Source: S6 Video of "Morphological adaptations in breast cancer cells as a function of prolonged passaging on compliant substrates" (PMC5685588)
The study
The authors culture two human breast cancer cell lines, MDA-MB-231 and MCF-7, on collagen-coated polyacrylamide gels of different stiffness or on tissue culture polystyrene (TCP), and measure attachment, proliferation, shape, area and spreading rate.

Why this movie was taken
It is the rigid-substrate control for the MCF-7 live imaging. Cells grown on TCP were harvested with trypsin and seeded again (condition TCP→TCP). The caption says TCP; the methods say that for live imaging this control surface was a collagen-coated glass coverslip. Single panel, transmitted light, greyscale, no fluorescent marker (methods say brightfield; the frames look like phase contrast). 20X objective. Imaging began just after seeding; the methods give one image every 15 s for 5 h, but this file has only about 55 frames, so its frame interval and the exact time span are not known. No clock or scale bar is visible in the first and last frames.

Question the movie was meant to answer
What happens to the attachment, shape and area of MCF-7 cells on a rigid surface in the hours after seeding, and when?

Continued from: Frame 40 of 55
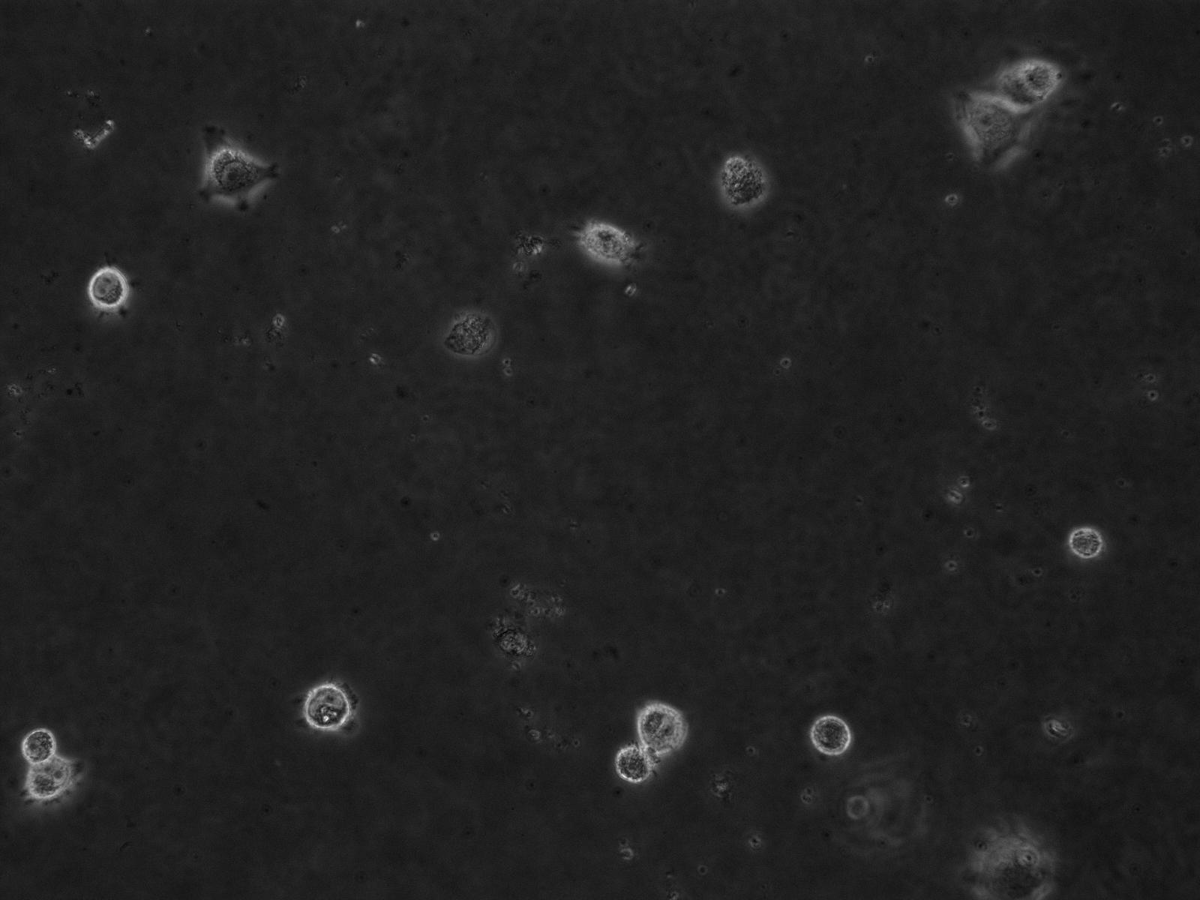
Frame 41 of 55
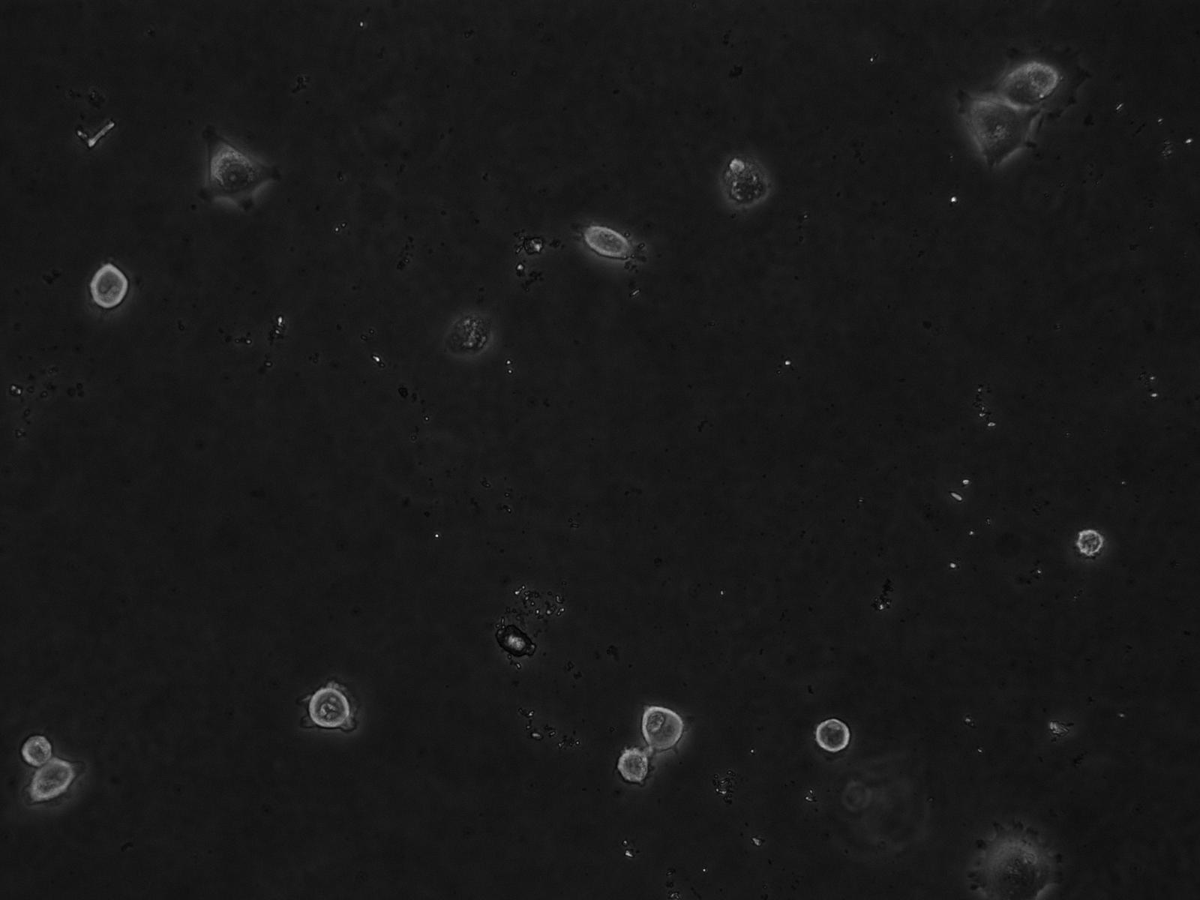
The anchored cells have kept their footholds, and several apparent losses were only focus: the plane has returned to the substrate, so crisper edges are not new growth. The lowest right-hand cell still carries its ring of dark lobes. In the upper-right pair, the upper cell has a broad, dark-cornered margin on its free side, so it spreads away from its neighbour while keeping their contact. The star-shaped cell holds its corners.

The lower-left cell shows thin lobes at several points around a round body. These look flatter than its earlier blebs, so adhesion-held actin protrusion is likelier, although the thick body has not followed. The round upper-left cell is now lemon-shaped with points at opposite ends, supporting re-anchoring under tension.

The cell beside the middle doublet shows no lobes even at its base, so its retreat was real. The far-right cell and the doublet's small partner have knobbly rims, suggesting active cortex or small blebs without spreading. One granular cell still carries the bright bump it has had since the start, too persistent for a bleb that swells and retracts, and neither granular cell has a fringe; this inactivity fits damage better than slow spreading.

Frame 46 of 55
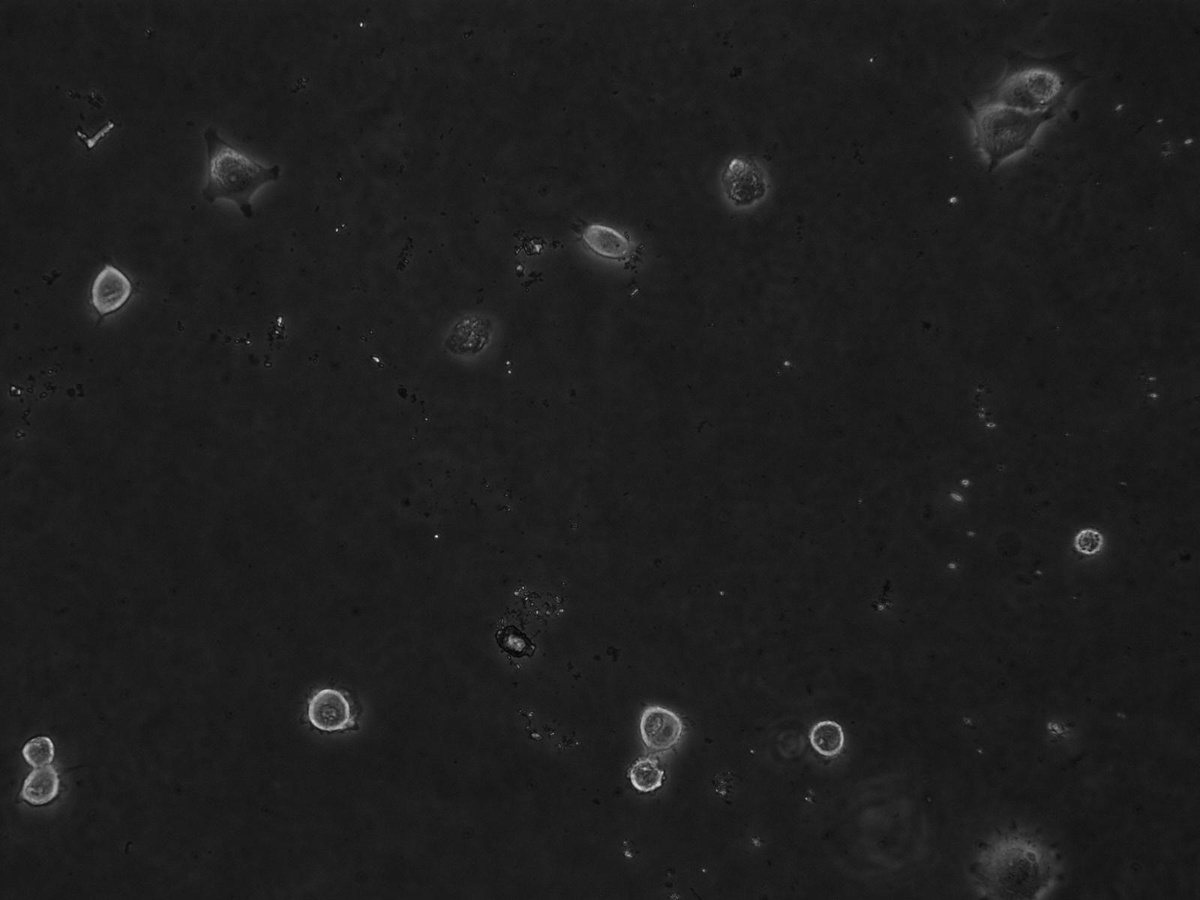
Anchored cells keep reshaping around secure footholds, while weaker contacts still fail. The star-shaped cell sharpens its corners and draws its edges further inward, probably because actomyosin tension now acts across a few strong adhesions. The lemon-shaped upper-left cell broadens and extends a thin tail beside its other points, so its re-anchoring has held so far, though its rim is still bright and its body thick.

In the upper-right pair, the upper body broadens along its neighbour as the border between them lengthens and the lower cell narrows into a skewed triangle. Growing cadherin contact could explain this, but so could one cell overlapping the other.

The left-edge doublet's lower cell holds its teardrop at first, then rounds up and swings beneath its partner, leaving a thin strand on its free side, probably a retraction fibre. The lower-left cell likewise loses most of its lobes, so I overestimated their hold. The middle doublet pivots again without spreading.

A faint small ring drifts past the round cell beside that doublet, probably a suspended cell or debris out of focus.

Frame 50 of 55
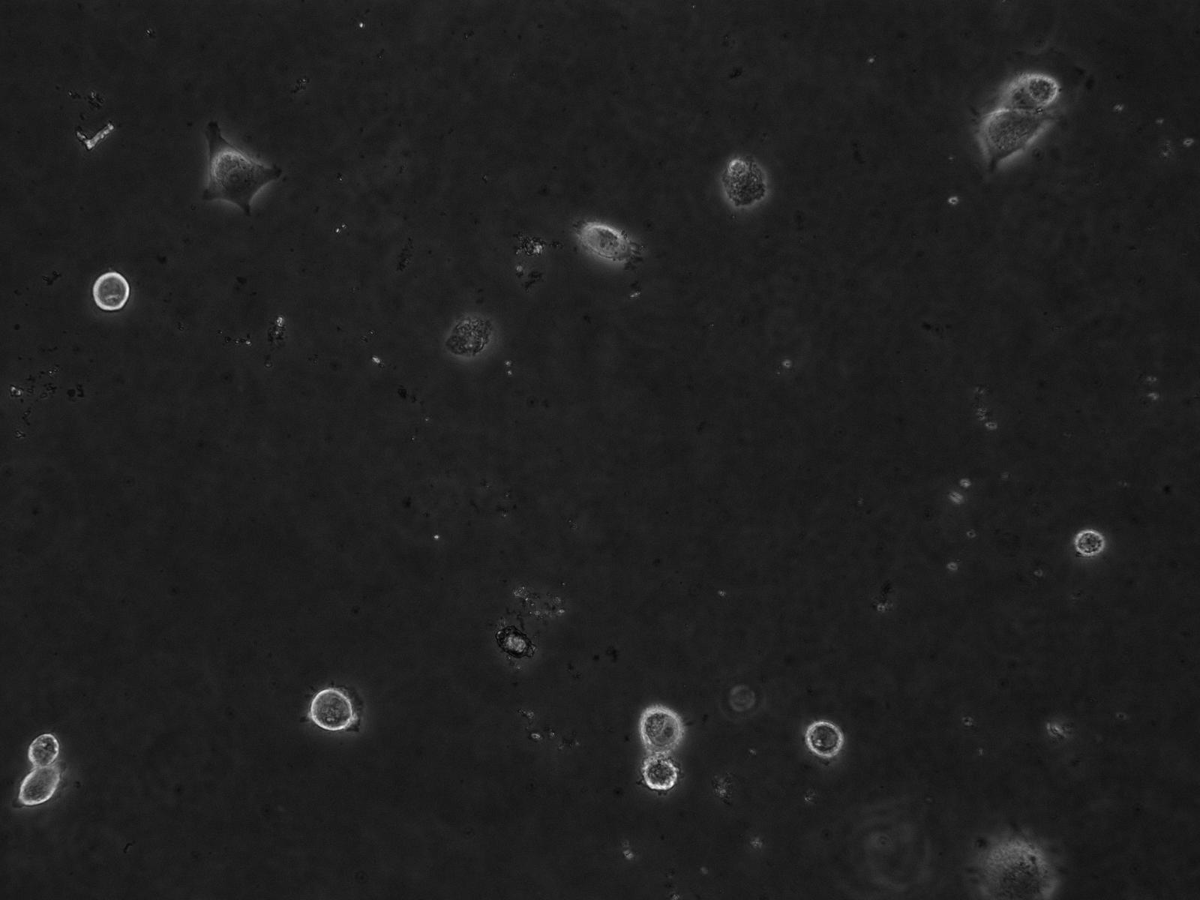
Footholds are still failing this late, even in a cell that had begun to recover. The lemon-shaped upper-left cell loses its points early, passes through an oval and ends as a smooth, bright-rimmed sphere in nearly the same place. Cortical actomyosin tension probably outpulled its few adhesions before the body could flatten over them.

The star-shaped cell shows the opposite outcome, keeping its footprint while its upper corner lengthens and its edges stay concave. In the upper-right pair, the lower cell draws in its outer side, suggesting partial retraction, though softer focus also weakens thin margins.

The left-edge doublet's lower cell stretches outward again, so its rounding was another reversible contraction. The middle doublet's small partner swings directly beneath the larger cell, still joined and knobbly. The lower-left cell stays round with a few side lobes.

The faint ring keeps drifting past fixed debris and gains definition, supporting an unattached cell or fragment above the surface.

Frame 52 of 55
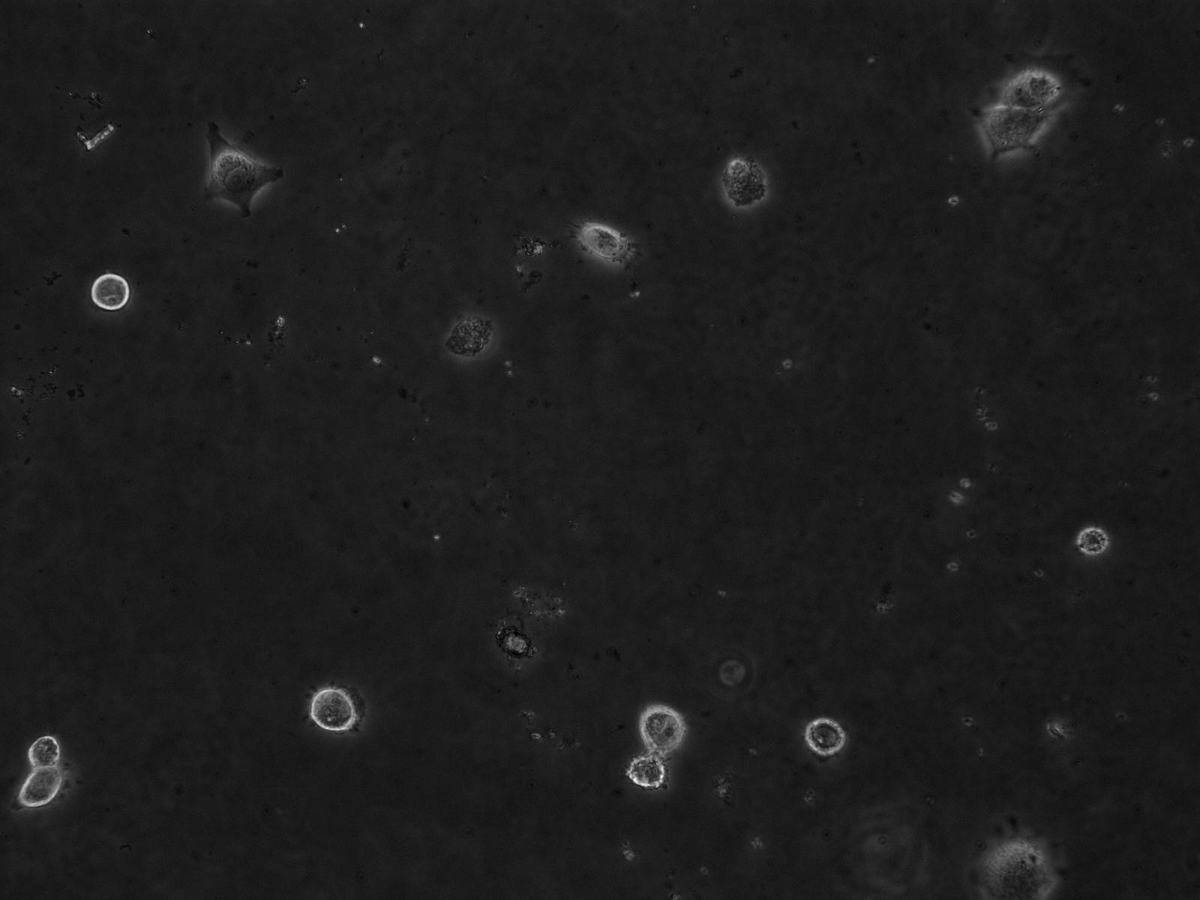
The secure footholds in the upper-right pair still allow rapid reshaping. The lower cell changes little at first, then quickly broadens from a skewed triangle into a polygon, with a concave lower edge between two corners and small points along its outer side. Its earlier retraction was therefore reversible. Probably actin protrusion rebuilt the margin while actomyosin tension pulled between adhesions. The upper cell's body changes little, but beyond it a thin dark margin shows first as a wavy line and then as a straight one, probably a ruffle on its free edge, and the two stay in broad contact.

The star-shaped cell and the lowest right-hand cell keep their footprints. The re-rounded upper-left cell remains a smooth sphere, with no sign of a second recovery.

The middle doublet's small partner swings to the lower left of the larger cell and goes from round to a knobbly oval. It stays joined by a narrow contact, so cell–cell attachment still outlasts its grip on the substrate. The beaded far-right cell shifts slightly without spreading, and the faint ring keeps drifting, as expected for something unattached.

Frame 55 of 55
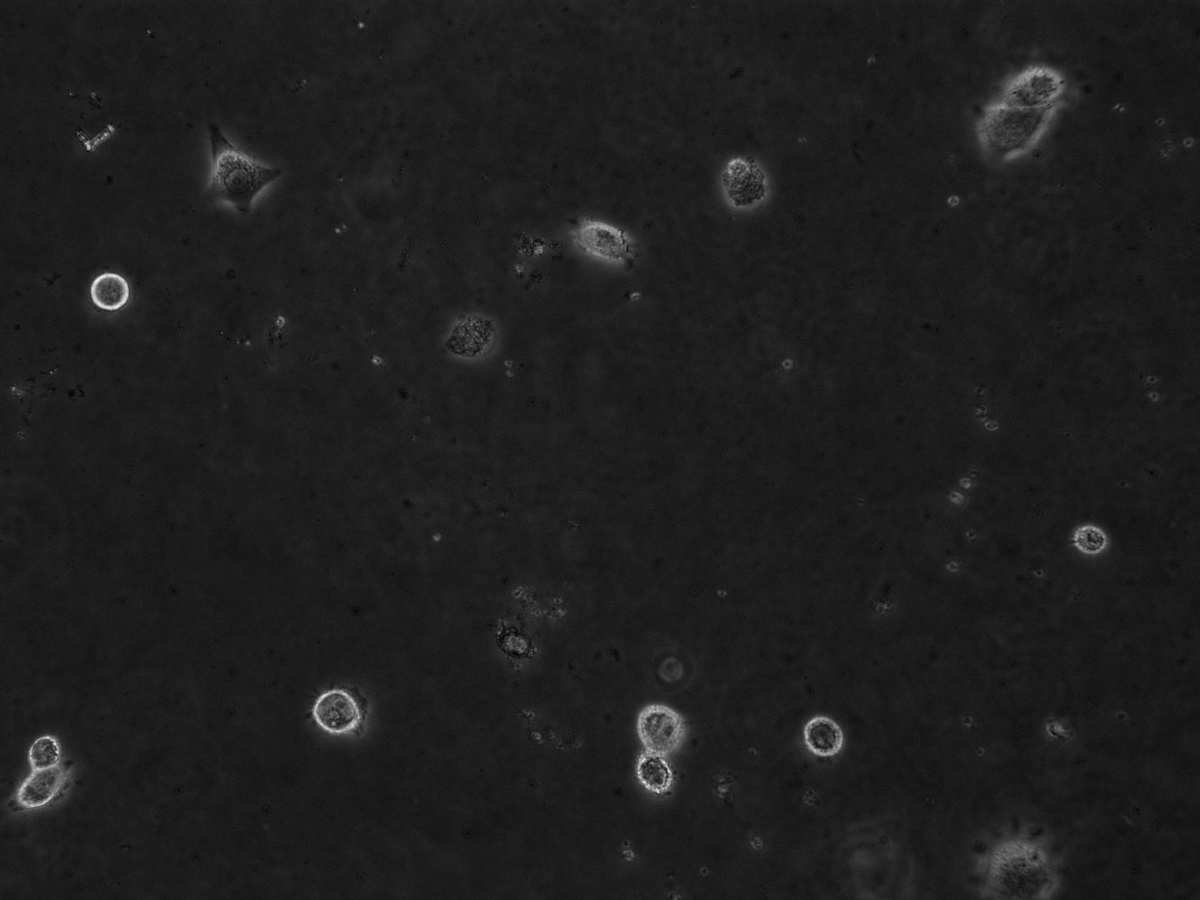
By the end of the recording, this rigid surface has supported stable spreading in only a minority of cells. The star-shaped cell and the lowest right-hand cell keep broad footprints, the upper-right pair stays flattened but covers less surface than at its widest, and the upper-middle cell stays short and tufted. Most others are round or reversibly attached, so rigidity alone does not guarantee quick spreading. Integrin recovery after trypsin or low initial adhesion could limit them, but neither is visible.

Even secure cells still remodel: the upper-right pair's lower cell smooths its two-cornered lower edge into a blunter outline, suggesting tension has redistributed. Slightly softer focus may also be hiding its corners and the star-shaped cell's lower point.

The lower-left cell moves slightly toward its side lobes while its body stays round. The middle doublet's small partner swings beneath its neighbour, back, and beneath again, still joined. The upper-left sphere never re-extends. The faint ring wanders about two diameters, confirming that it is unattached.

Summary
Trypsin-released MCF-7 cells begin mostly as near-spheres, although one at upper right already sits in a thin sheet (frame 1). Re-spreading is a contest: integrin adhesions and actin protrusion extend the edge while cortical actomyosin pulls the cell round. The movie shows only shapes, so these molecular roles come from other work.

A few cells put out thin fringes by frames 4–8, and more follow by frames 12–13. Edges lead, and bodies flatten mainly from frames 16–24. The upper-left star-shaped cell then gains concave edges between fixed corners (frames 26–55), suggesting tension across lasting adhesions. The lowest right-hand cell keeps a wide footprint. The upper-right pair flattens and keeps remodelling, but ends about a fifth smaller than at its widest.

Other cells lose ground. The cell beside the middle doublet has fans at frame 13 but is round by frame 40. The pointed upper-left cell rounds at frame 23, partly recovers by frames 41–46 and is a sphere by frame 50. The lower-left cell blebs, is widest around frames 18–23 with short spikes, then contracts by about a third and ends round. Both doublets stay joined while pivoting or reshaping.

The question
Partly answered. On this rigid surface, attachment and spreading are uneven. Area starts to grow with the fringes, before bodies flatten: the lowest right-hand cell's outline doubles by about frame 8, while the star-shaped cell's grows mainly from frames 8–22, to more than twice its start, and then levels off. A minority hold broad footprints to frame 55. Many others stay round or retract (frames 23, 40, 50), so area does not rise steadily in every cell. Frames 1, 8, 22, 41 and 55 show this best.

Clock times cannot be given because the frame interval is unknown. Outlines include some halo, few cells are in view, focus shifts hide thin margins, and round cells may still be attached. In the companion movie of MCF-7 on a 1 kPa gel (S7), cells stay round and clustered in all sampled frames, with no visible broad sheets. This fits a benefit of rigidity, but that field is more crowded and its time scale is also unknown.

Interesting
1. Early protrusion does not guarantee success. The lowest right-hand cell and the cell beside the middle doublet both protrude early; the first, with a fringe all around, spreads widely, while the second, with a few fans, rounds. The star-shaped cell starts smooth and still spreads. Adhesion maturation may matter more than protrusion. The contrast is clear, the cause uncertain; mitotic rounding, light damage or poor health could also make cells round. Test with paxillin and actin reporters, a DNA marker, lower light exposure and low-dose blebbistatin.

2. Cell–cell attachment outlasts substrate grip. Both doublets stay joined; the left-edge one is already together when its second cell comes into view (frame 2), so when it formed is unknown. Surviving or rebuilt E-cadherin is plausible; incomplete division could also explain a doublet. Persistence is clear, mechanism unknown. Test with E-cadherin imaging, blocking antibody and non-enzymatic harvest.

3. The two granular cells never gain a lasting fringe, although one drifts early and then settles, and one carries the same bright bump throughout. They may be damaged or dying cells stuck passively. I am moderately confident that they do not spread, less so about damage. Test with propidium iodide and annexin V during imaging.

